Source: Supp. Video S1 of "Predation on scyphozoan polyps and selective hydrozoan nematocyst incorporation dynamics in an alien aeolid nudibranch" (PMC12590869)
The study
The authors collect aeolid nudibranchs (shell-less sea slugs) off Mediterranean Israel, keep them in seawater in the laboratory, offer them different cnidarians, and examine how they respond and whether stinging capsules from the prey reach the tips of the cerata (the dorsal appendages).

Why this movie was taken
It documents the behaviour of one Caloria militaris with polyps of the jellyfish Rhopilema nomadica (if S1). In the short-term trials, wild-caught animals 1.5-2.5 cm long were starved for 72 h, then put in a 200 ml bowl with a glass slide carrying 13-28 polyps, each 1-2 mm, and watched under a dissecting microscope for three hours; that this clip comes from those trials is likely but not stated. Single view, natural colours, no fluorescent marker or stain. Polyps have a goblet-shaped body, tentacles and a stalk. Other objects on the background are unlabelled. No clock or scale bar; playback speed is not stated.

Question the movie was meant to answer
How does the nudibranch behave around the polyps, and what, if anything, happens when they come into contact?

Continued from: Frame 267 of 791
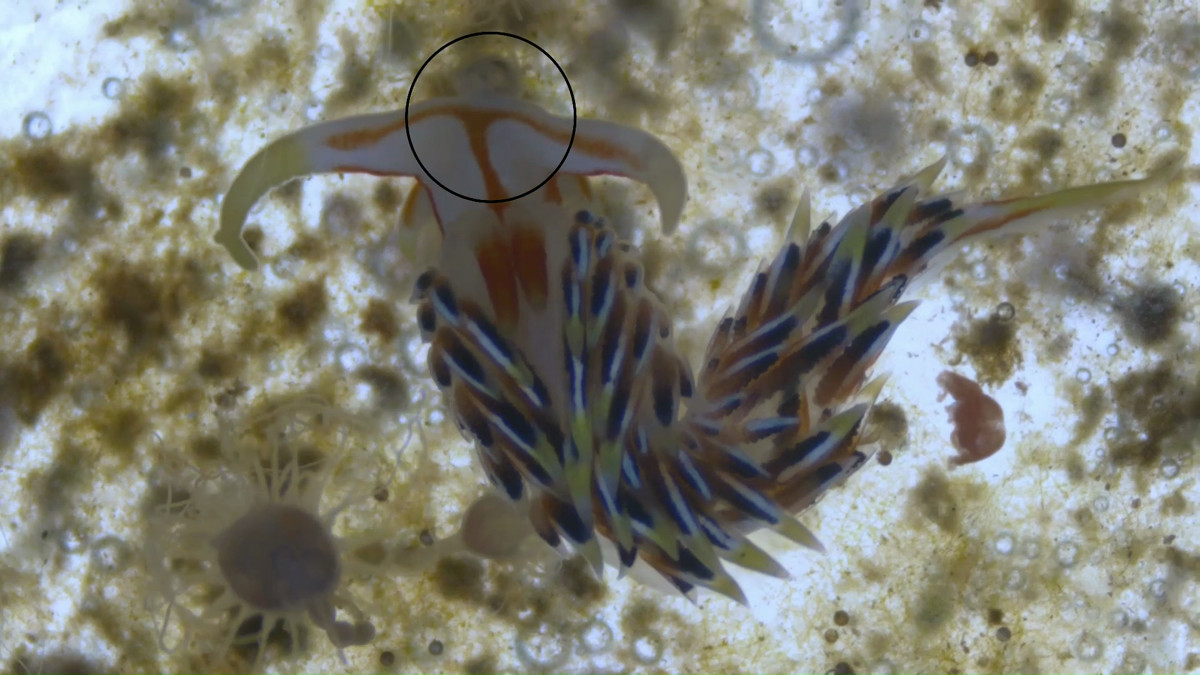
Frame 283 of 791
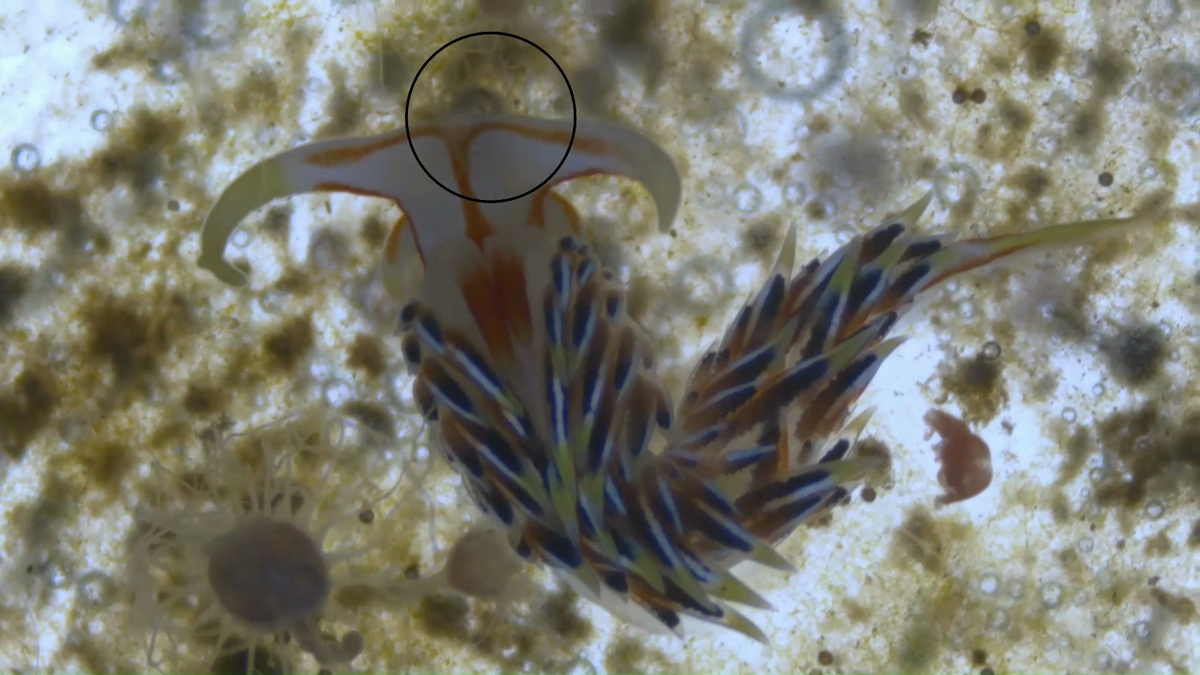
The slug eases its head forward against the polyp again instead of leaving after its pullback. Relative to the debris the head's front edge regains about the distance it had lost in that pullback, while the reddish lump and tail shift together with the substrate. The neck looks a little longer, as it would if muscles squeezed its fluid-filled tissue forward. The polyp's rounded body remains visible and apparently whole at the head's edge, so no swallowing has occurred, though its mouth-facing side is hidden.

The other open polyp is displaced in the same direction relative to the debris. Water movement, or a viewing shift affecting raised structures, could therefore account for part of the slug's apparent advance.

The oral tentacles stay curved back and the cerata do not bristle further. Returning to the polyp fits continued probing and weakens the case for strong deterrence, but does not show feeding.

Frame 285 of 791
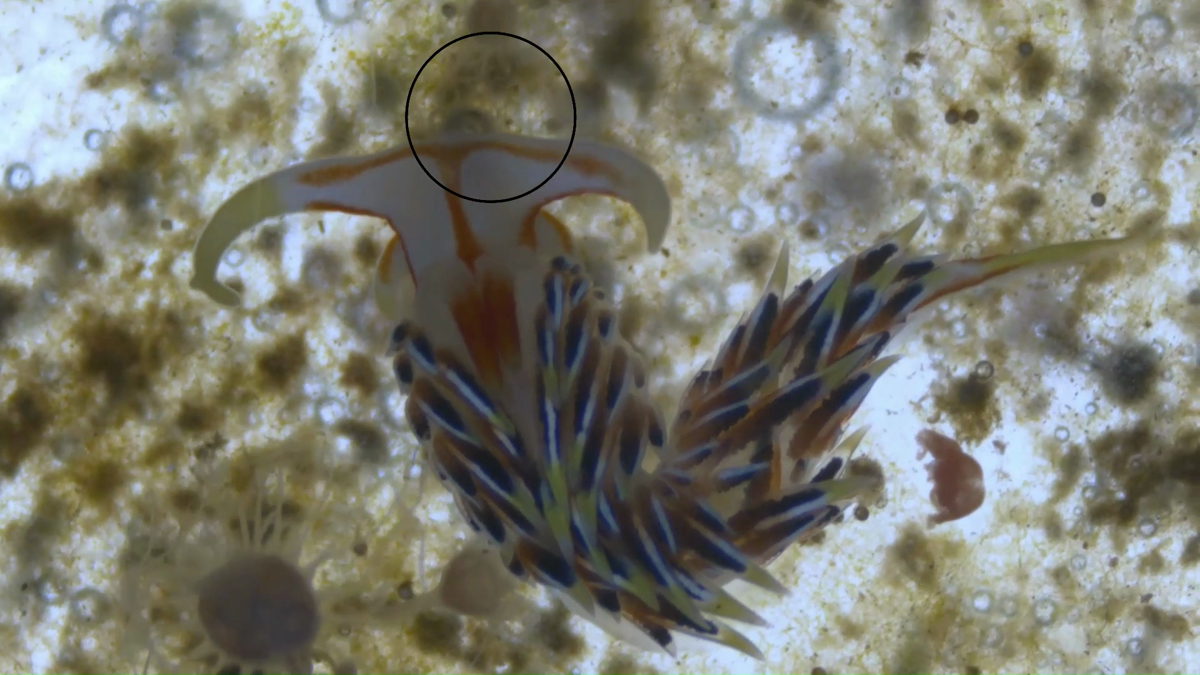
The slug holds its place at the polyp, with no visible change in behaviour over these two frames. Its head, tail, debris and the reddish lump shift by nearly the same amount, so the whole scene has moved and the slug has neither advanced nor withdrawn. The polyp's rounded body still shows at the head's front edge, apparently whole. The oral tentacles stay curved back and the cerata stay flat, so nothing here suggests a fresh sting response or a bite, though the side of the polyp facing the mouth remains hidden.

The other polyp moves farther than the debris, opposite to its previous displacement, which fits passive swaying on its stalk; its blurred tentacles remain extended. The head does not clearly swing back with it, so the slight approach noted before may have been partly the slug's own movement, but the difference is too small to be sure.

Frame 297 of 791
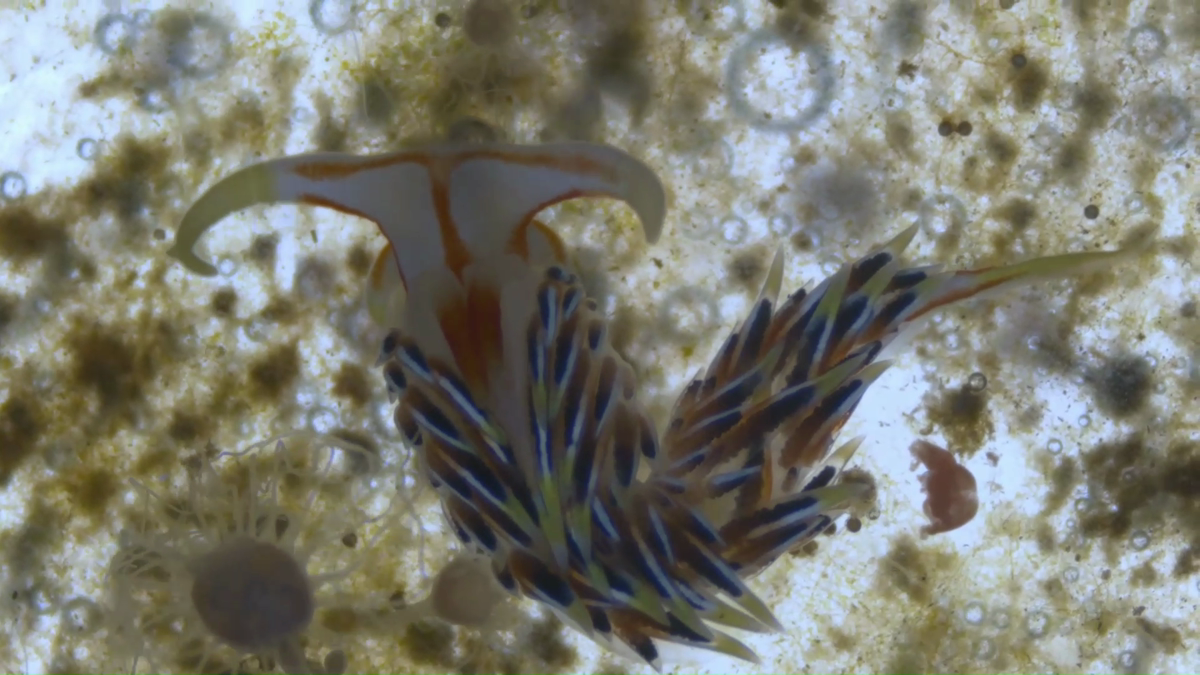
The slug keeps its head at the polyp but starts moving its oral tentacles again. Relative to the debris, the tentacle on the outer side of the bend swings forward and outward in a smooth, steady sweep, while its tip stays kinked inward. The other tentacle lifts slightly in the same direction. Muscles in the tentacle walls and bases probably bend these fluid-filled structures, letting their sensory skin sample new water and substrate. The slow pace fits searching or a change of posture better than a startle response.

The head edge, front cerata and tail shift about as much as the debris, so the slug neither advances nor retreats. The polyp's rounded body still shows at the head's front edge, with no sign of swallowing. The cerata stay flat, so there is still no strong sting response.

The polyp beside the front cerata sways again on its stalk. Its full crown of long, extended tentacles is visible mainly because focus improved, and it shows no contraction despite its neighbour being probed.

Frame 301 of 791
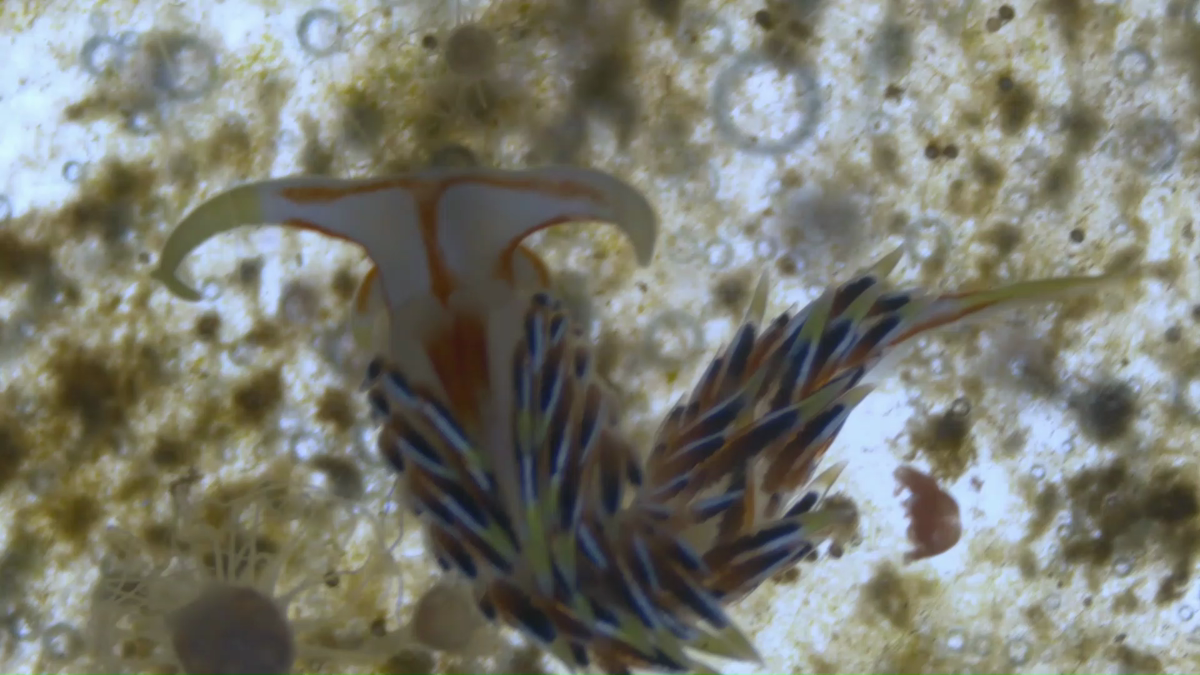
The slug holds still at the polyp, neither retreating nor pressing further over it. Head, front cerata and tail shift by about the same amount as the debris and reddish lump, so nearly all of the displacement is shared by the scene. The outer oral tentacle's sweep has largely stopped. Its tip may still be uncurling slightly, but that is too little to call a new search stroke. The polyp's rounded body stays visible at the head's front edge, and the cerata remain flat, so there is no sign of swallowing or of a strong sting response.

A second rounded body just ahead of the head now shows fine strands, making it a probable further polyp within the slug's reach. It and the polyp beside the front cerata both move slightly farther than the debris in the same direction. Passive sway, or a viewing shift affecting raised structures, explains this better than active bending.

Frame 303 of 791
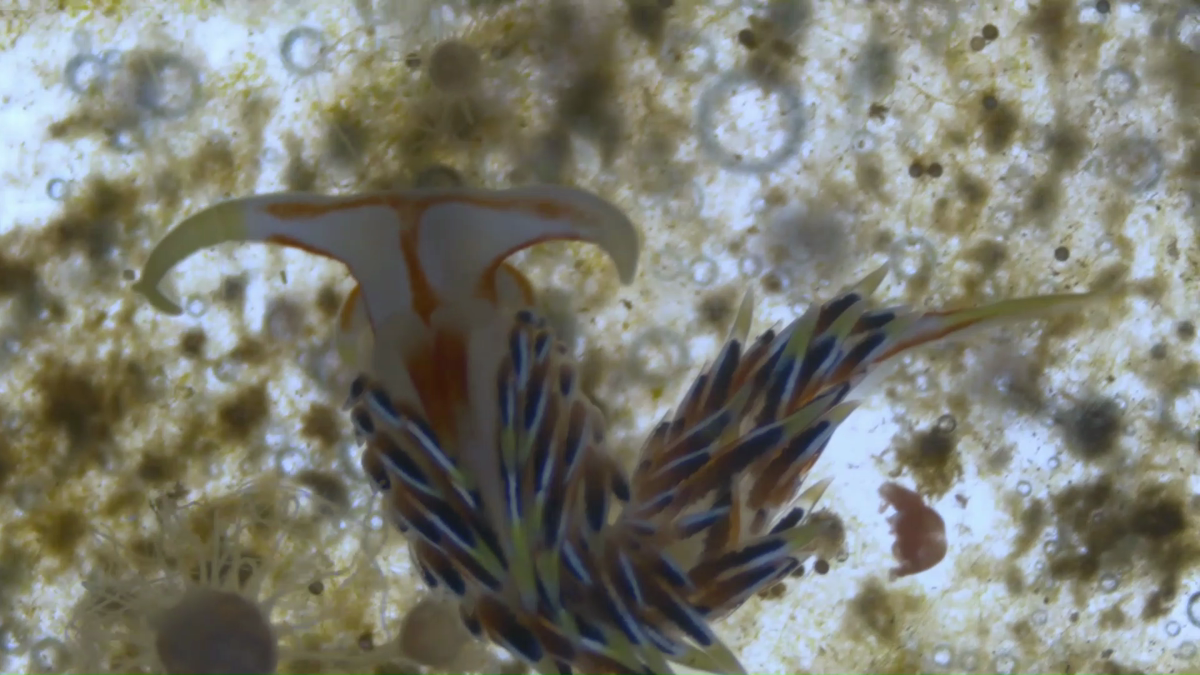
The slug stays at the polyp and may be easing its neck back slightly, but it shows no clear change in behaviour. The tail, reddish lump and debris shift together, so the rear of the body remains anchored. The front of the head and the nearest front cerata lag only slightly behind the substrate, while the neck looks a touch shorter and the cerata beside it a little more spread. A weak contraction of lengthwise muscle would do this, but the change is too small to call a withdrawal.

The polyp's rounded body still shows at the head's front edge, so it has not been swallowed whole. The oral tentacles keep their backward curve and the cerata do not bristle, so a strong sting response remains unsupported.

The open polyp beside the front cerata moves differently from the debris, again consistent with passive swaying, and keeps its tentacles extended. The probable polyp ahead of the head moves with the substrate this time.

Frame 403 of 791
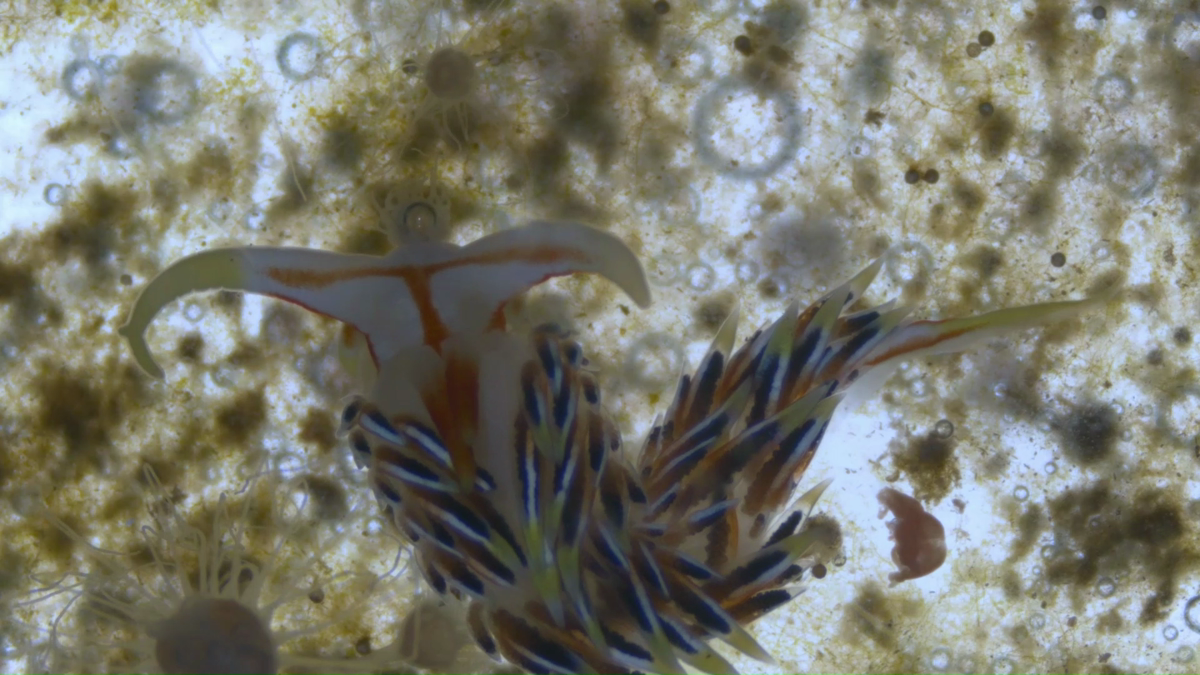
The slug pulls its head back from its resting place on the polyp after a long hold, but again it does not leave. The head stays almost still at first, then retreats and tilts in one quick step, with the inner oral tentacle thrown forward. That tentacle then lowers gradually, restoring the flatter T, while the neck stays shortened and the tail anchored. Lengthwise muscles probably contracted more strongly on one side. The timing fits a mild reaction to a sting or distasteful touch better than the earlier slow sweeps do, though a repositioning stroke is possible.

The uncovered polyp still has its tentacle crown, with the bubble on its disc, so it has not been swallowed. It is drawn backward with the head during the quick step and then swings part of the way forward again, while the head's edge still meets it. The slug therefore probably has hold of it, by its lips or through sticking tentacles, although no bite can be seen.

The rounded body farther ahead is another polyp, with clear tentacles. It narrows by about a tenth while the inner oral tentacle sweeps close to its crown, then nearly recovers. Touch may have made it contract, though contact is not resolved.

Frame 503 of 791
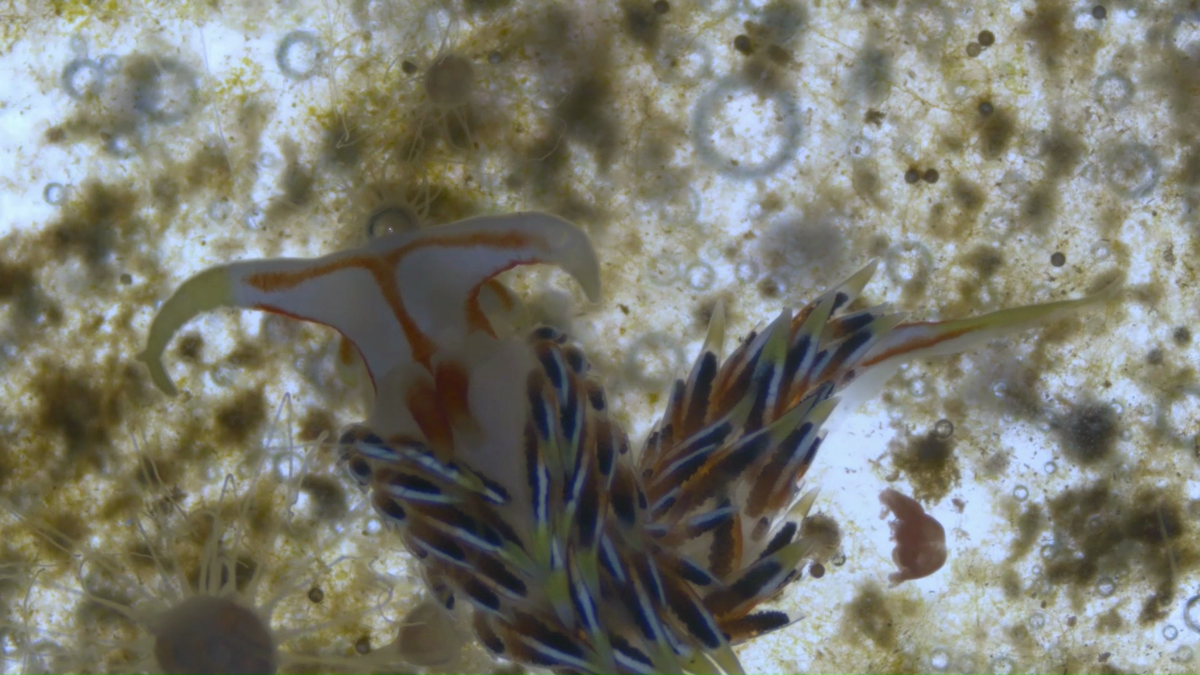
The slug swings its head sideways toward the outer side of its bend, and the polyp goes with it. The inner oral tentacle first lifts forward, then draws back and hooks inward as the head tilts; most of the turn comes early, followed by slow drift. With the tail anchored, one-sided contraction of neck muscle probably drives this. It looks like handling or probing of the prey rather than escape.

The polyp moves the same way relative to the debris, beginning early in the swing, and stays at the head's edge. The neighbouring polyp ahead does not travel with it, so passive sway is unlikely and the slug is probably holding or pushing its prey. The polyp's base now lies under the head, but its crown is still open around the bubble, with many separate tentacles spread on the side away from the head. It has therefore not been eaten yet; a bite at its hidden base cannot be excluded.

The rhinophores separate into two shorter patches, probably by rising or parting as the head rolls. The front cerata fan outward near the other polyp's extended tentacles. This is local and gradual, so a postural effect is likelier than general bristling.

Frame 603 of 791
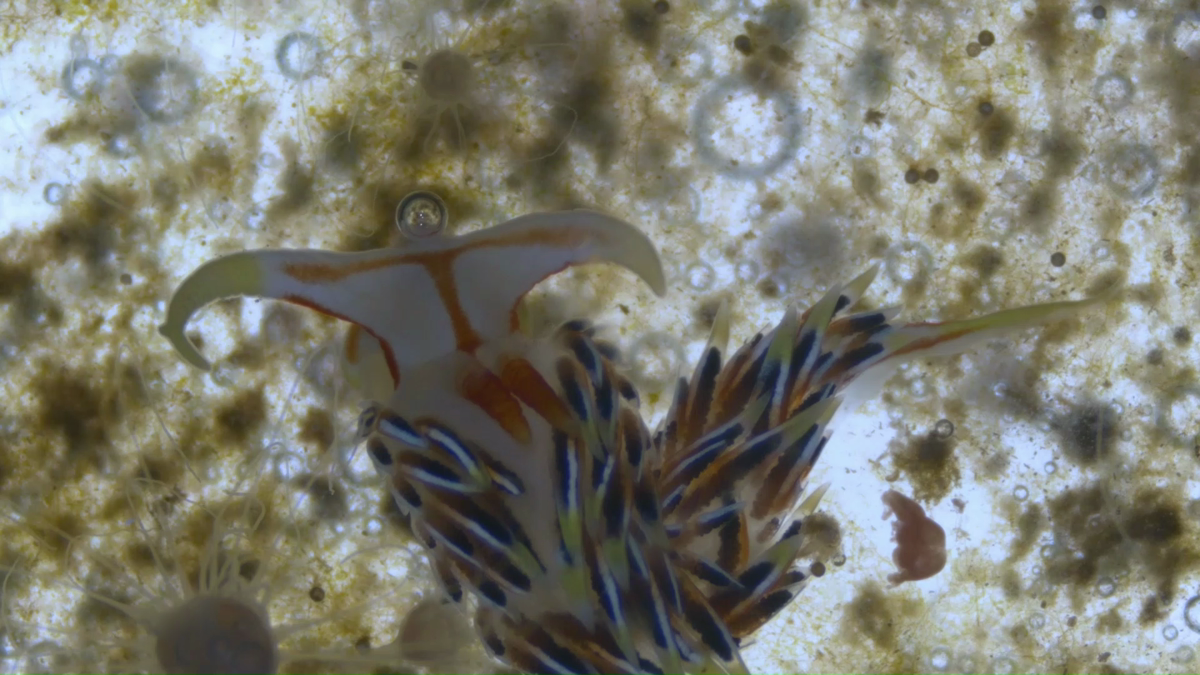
The slug most likely eats the polyp during this interval. The crown is still spread as the inner oral tentacle reaches forward early on. The head then draws back and turns toward the inner side of its bend, dragging the polyp's remains with it, and the many tentacles are reduced to a one-sided, ragged tuft, then to a few stubs, then to a frayed scrap against the head. By the end only a faint remnant shows, while the gas bubble that sat on the polyp's disc is left clear and round at the head's edge. The neighbouring polyps keep their crowns, so focus or water movement does not explain the loss. Contraction alone fits less well, because the crown frays and disappears toward the mouth.

A pale bulge pushes out from the head's front edge during the pullback, probably lips closing on the prey, and largely sinks back as the head eases forward, regaining about half of the distance. In the aeolid Berghia the inner lip attaches to the prey, the head rises and the radula and jaws draw tissue into the mouth (PMC9016961); the mouthparts themselves are hidden here. The tail base stays anchored and the cerata do not bristle.

The two tapered rhinophores are now distinct, parting and then pointing backward as the head turns.

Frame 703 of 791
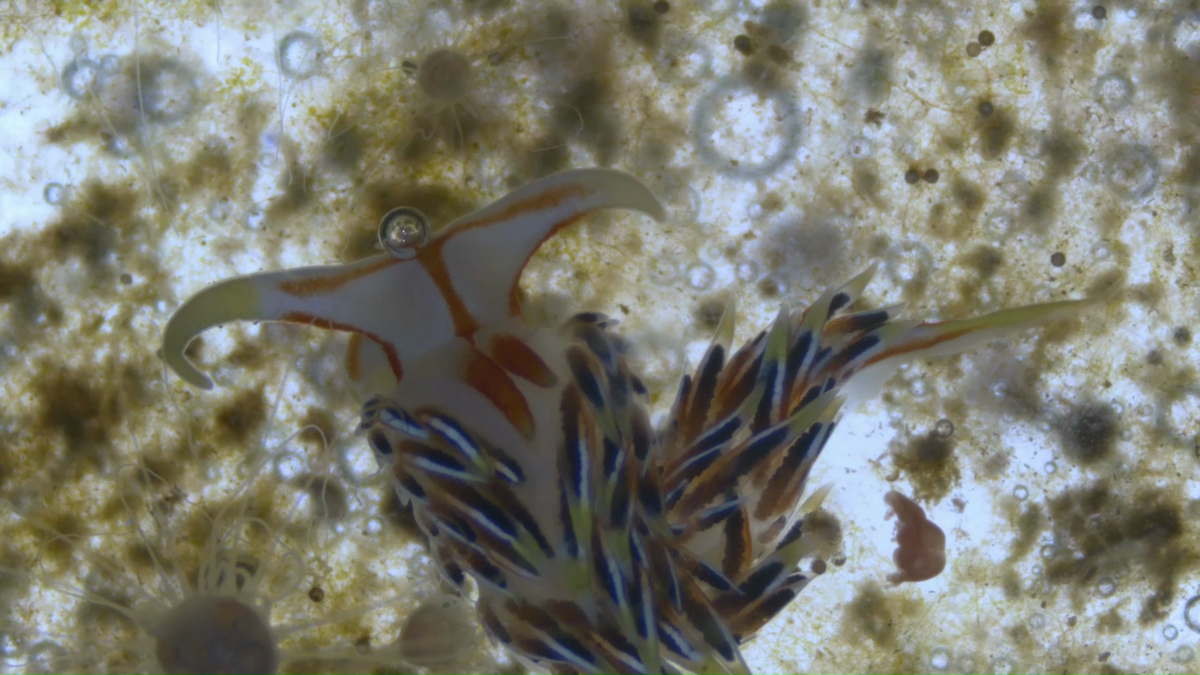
The slug has almost nothing left of the polyp at its mouth and swings its head slowly back toward the outer side of its bend. The last faint remnant beside the bubble disappears early in the interval, and the patch of debris that the crown had covered lies bare. Complete ingestion is the likeliest reading, although a contracted stump hidden under the head cannot be excluded. A small nub later shows at the head's edge beside the bubble; it could be a fold of the lips or a last shred of prey.

The inner oral tentacle rises steadily while the outer one sinks a little and keeps its tip curled under, so the flat T tilts; with the tail anchored, one-sided neck contraction probably drives this. The even pace argues against a startle response to stings. The rhinophores part late as the head rolls. The bubble travels with the head's edge and now overlaps it, so it probably clings to the slug.

The polyp beside the front cerata stays open, its long tentacles reaching among the front cerata and toward the outer oral tentacle. Some strands cross them in this view, but contact is unproven, and the cerata do not bristle.

